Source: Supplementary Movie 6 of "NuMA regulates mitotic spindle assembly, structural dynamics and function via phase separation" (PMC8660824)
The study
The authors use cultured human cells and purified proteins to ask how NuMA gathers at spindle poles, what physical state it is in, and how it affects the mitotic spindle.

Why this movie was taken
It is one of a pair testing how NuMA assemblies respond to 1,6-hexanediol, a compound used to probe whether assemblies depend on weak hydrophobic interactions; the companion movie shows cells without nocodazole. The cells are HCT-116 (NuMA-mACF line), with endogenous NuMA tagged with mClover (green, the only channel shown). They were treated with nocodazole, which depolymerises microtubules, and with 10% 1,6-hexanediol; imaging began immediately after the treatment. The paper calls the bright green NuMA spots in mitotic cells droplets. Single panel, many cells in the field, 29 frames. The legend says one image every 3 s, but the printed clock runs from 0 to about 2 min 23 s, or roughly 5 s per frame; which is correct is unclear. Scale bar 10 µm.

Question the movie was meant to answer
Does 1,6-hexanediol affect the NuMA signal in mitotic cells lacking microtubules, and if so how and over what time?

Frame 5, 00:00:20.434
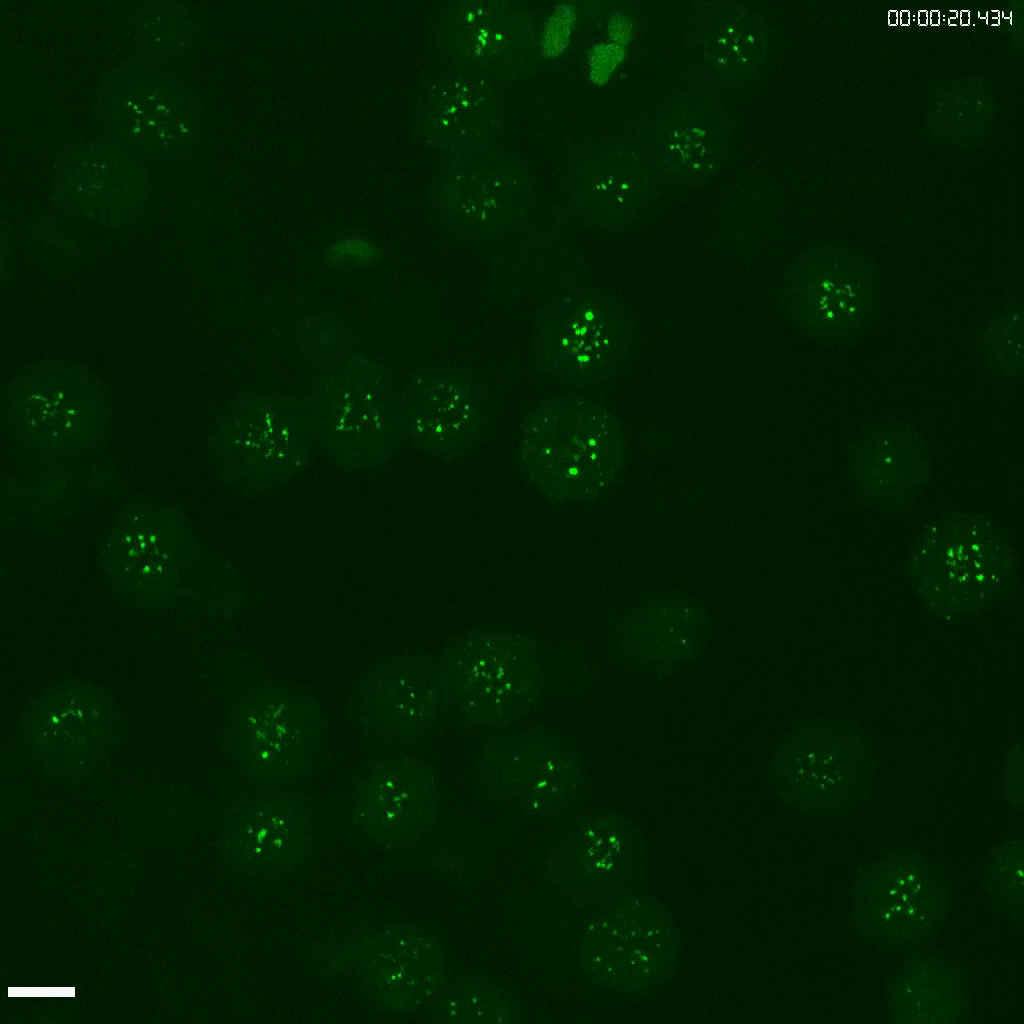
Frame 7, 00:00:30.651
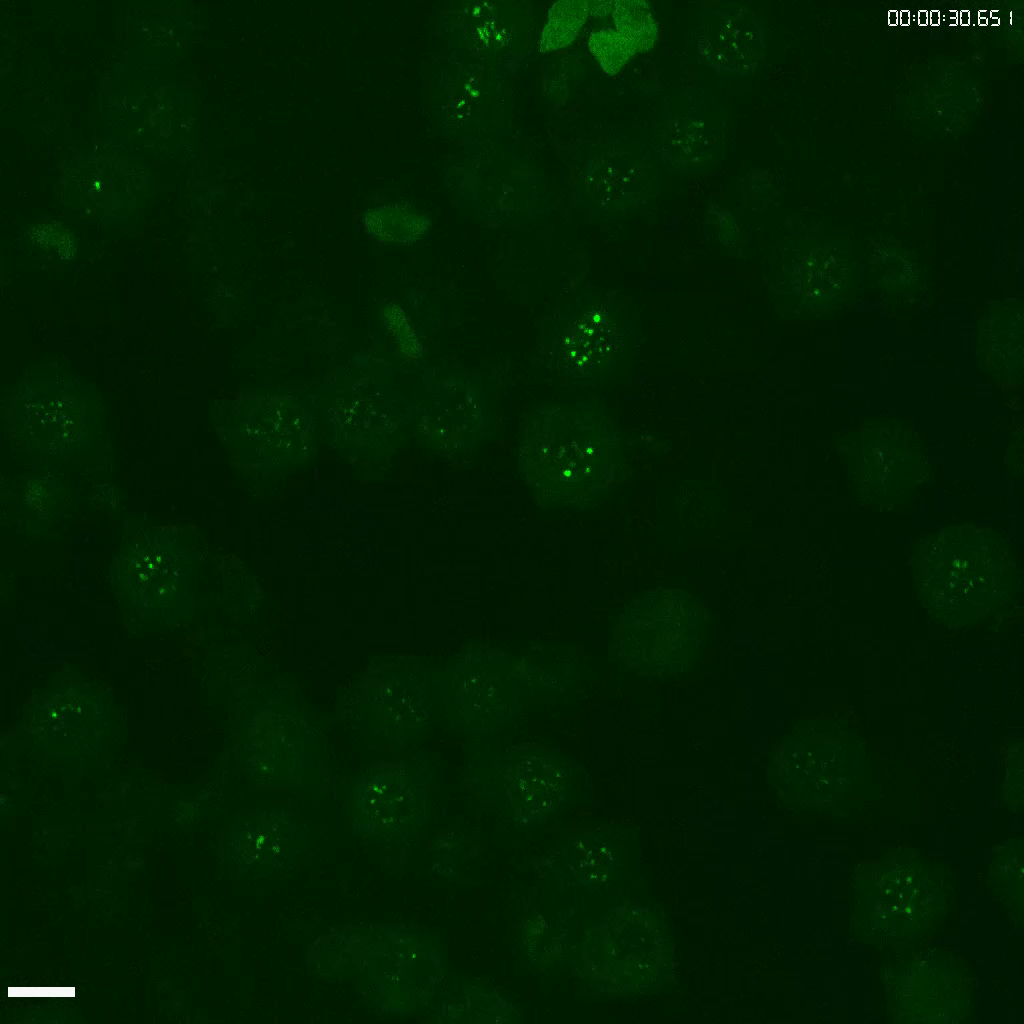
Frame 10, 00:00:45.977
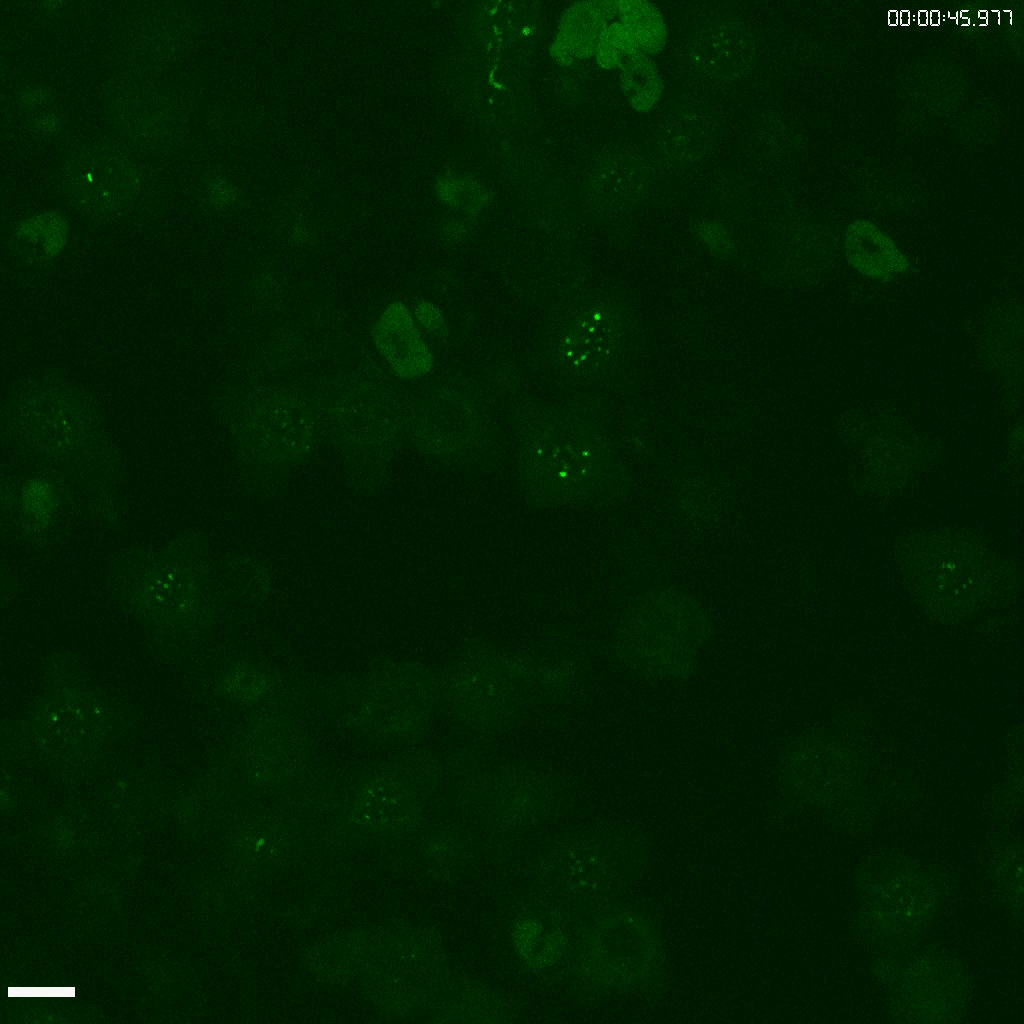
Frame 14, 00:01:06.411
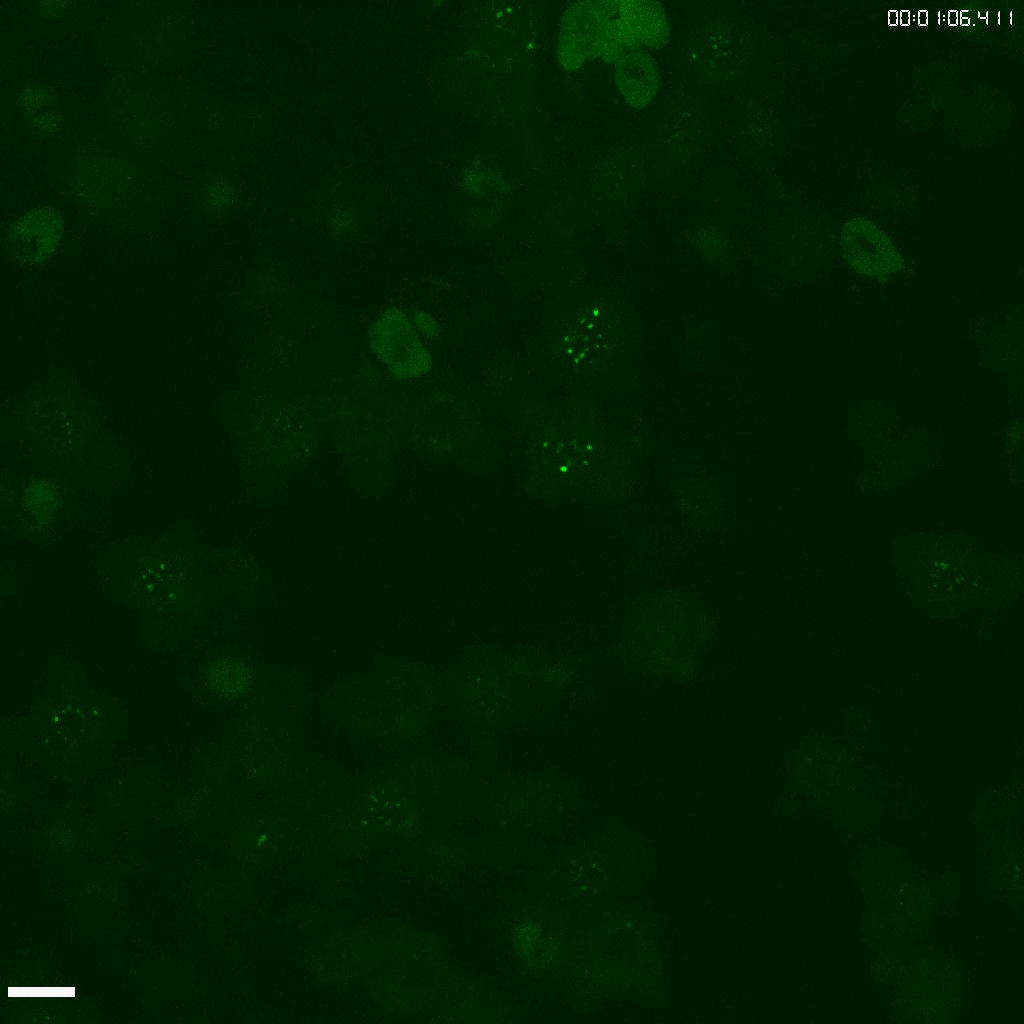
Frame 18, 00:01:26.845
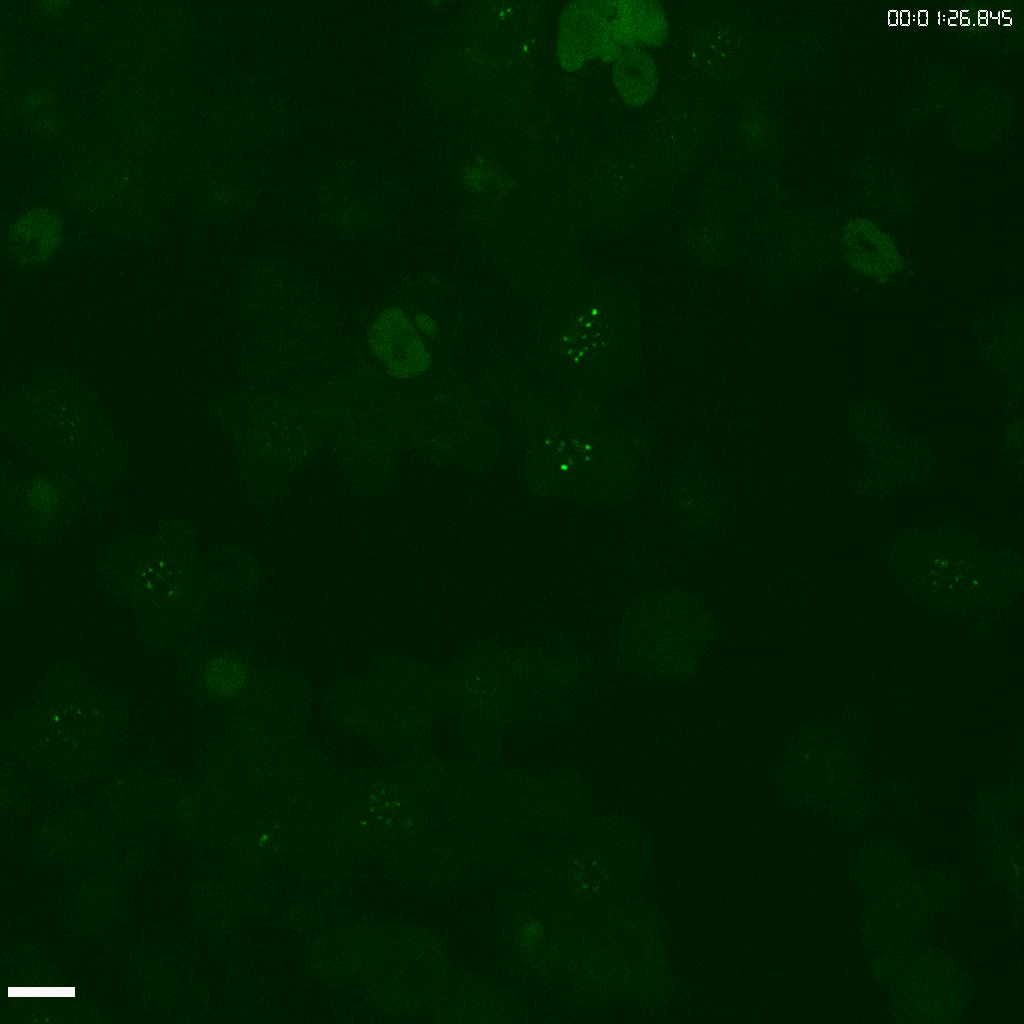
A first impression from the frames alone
Faint, irregular central NuMA outlasts brighter peripheral specks. Besides round foci, this cell has weak, short, irregular or streak-like NuMA among its large bodies. Traces persist to late frames, while many comparable or brighter peripheral specks are gone by about 25-31 s. Resistance therefore does not simply follow brightness or size. Inference: this could be a second NuMA state, such as a coat on chromosomes or centromeres, or NuMA on short surviving microtubules. The notes treat the centre as NuMA-poor. Out-of-focus foci could also look like faint streaks.

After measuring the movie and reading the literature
Faint central NuMA outlasts brighter edge specks
In one nocodazole-treated dividing cell given hexanediol, faint irregular patches of the spindle protein NuMA near the cell centre stayed visible for over two minutes while brighter dots at the cell edge vanished within about 25-31 seconds, but whether this reflects a different kind of NuMA, simply larger amounts of it, or focus is not settled.

The cause cannot be tested in this movie: there is no tubulin, DNA or centromere channel and no depth stack. One test that could be run, whether irregular shape protects a body, came out against the reader's idea.

What is seen is narrower. In the lower of two cells with large NuMA bodies, faint branched NuMA lies between the foci from the first frame. Edge specks with equal or higher peaks fade to background by 25-31 s, while short central pieces remain at the last frame. Two central bodies of peaks 64 and 74 kept 21% and 28% at frame 7; edge specks of peaks 65-163 kept 2-10%. Peak brightness therefore does not predict resistance. Amount does: the streaks hold 2700-3100 units against 440-1490 in most single specks.

Among 24 cells, 4 have such dim, extended central bodies. They clearly persist only in this cell; two cells lose them and one is poorly tracked. A looser pattern, central bodies outlasting edge bodies of similar amount, holds in 9 of 11 cells (p=0.065), or 8 of 10 without this cell (p=0.11); a wider match gives 10 of 14 (p=0.18). Regression over 263 bodies finds amount strongest at 20 s and a weak radius effect through 31 s, but cell centres were hand placed. Among the largest bodies, mid-radius ones did as well as central ones.

Focus is a live concern. One central piece brightened while other signal fell, and the streaks are wider than in-focus specks.

The likeliest account mixes larger NuMA amount with partial anchoring to leftover microtubules. In the one nocodazole cell of Movie 4, tubulin enters NuMA foci, but it falls with radius significantly in only 3 of 10 frames. The nearest paper opened, PMC12669695, reports that the same 100 ng/ml nocodazole leaves microtubules and that NuMA bodies do not form when they are fully lost. That is support from elsewhere, not a demonstration here.

The source says almost all droplets were destroyed within 60 s. Fig. 2c shows mostly central survivors without comment. No other movie opened combines both drugs, so repetition is untestable. What remains new is an uneven, possibly position-linked loss, weakly supported beyond one cell. The deciding test is hexanediol at high nocodazole, with tubulin, DNA and centromere stacks.

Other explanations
1. Amount alone: bodies with more NuMA dissolve later. For: strongest predictor at f5; streaks hold about 2-6 times a typical speck. Against: radius keeps an effect after size in regression; 9 of 11 cells favour the centre at matched total, p=0.065; one matched edge group lost 98% by f7. About 0.35 as main cause.
2. Defocus and plane shift: streaks are blurred foci, or new signal enters the plane. For: width, brightening f5-f7. Against: separate elongated pieces persist about 20 frames. About 0.2 as the whole explanation; likely contributor.
3. Chromosome, centromere or kinetochore coat. For: pieces border a dark central gap; dark holes in other cells; hexanediol condenses chromatin. Against: no marker; elongation has no protective effect. About 0.1.
4. Drug reaching the edge first: unlikely; diffusion over 10 um is subsecond (established knowledge) and small central bodies are lost too.
5. Bleaching or codec: would not remove edge specks selectively; specks stay absent when grain returns.

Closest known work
Nearest: PMC12669695 (opened): re-examines this system, finds 100 ng/ml nocodazole leaves microtubules and NuMA bodies need them. Same protein and dose, HeLa not HCT-116; it criticises hexanediol use but the passages read do not say which bodies resist it. Left as new: only the uneven, possibly position-linked loss within a cell. 
PMC8660824 (opened, source): near-total dissolution in 60 s, no analysis by position. 
PMC5706958 (opened): NuMA at microtubule minus ends after nocodazole washout; no hexanediol in passages read. 
PMC7898662 (opened): hexanediol dissolves bodies and condenses chromatin; not NuMA. 
PMC8047419 (opened): review; nothing relevant under searched terms. 
PMC7948595 (abstract only): hexanediol impairs kinases and phosphatases.

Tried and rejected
Shape as a predictor: tested, not protective, slightly negative at f5. Recurrence of faint persistent bodies: clean in 1 of 4 cells with such bodies. Automatic segmentation found 6 cells and missed the target, and in that run bright bodies at mid radius were also lost by f8; replaced by 24 hand-placed cells. First crops were offset. Peak-matched pairs: 28 of 35, but majority in only 10 of 14 cells. In the 3500-8000 size class mid-radius bodies kept as much as central ones (f7 0.16 vs 0.07, n=6 vs 44), against a simple central rule. Saturation, drift and repeated frames rejected.

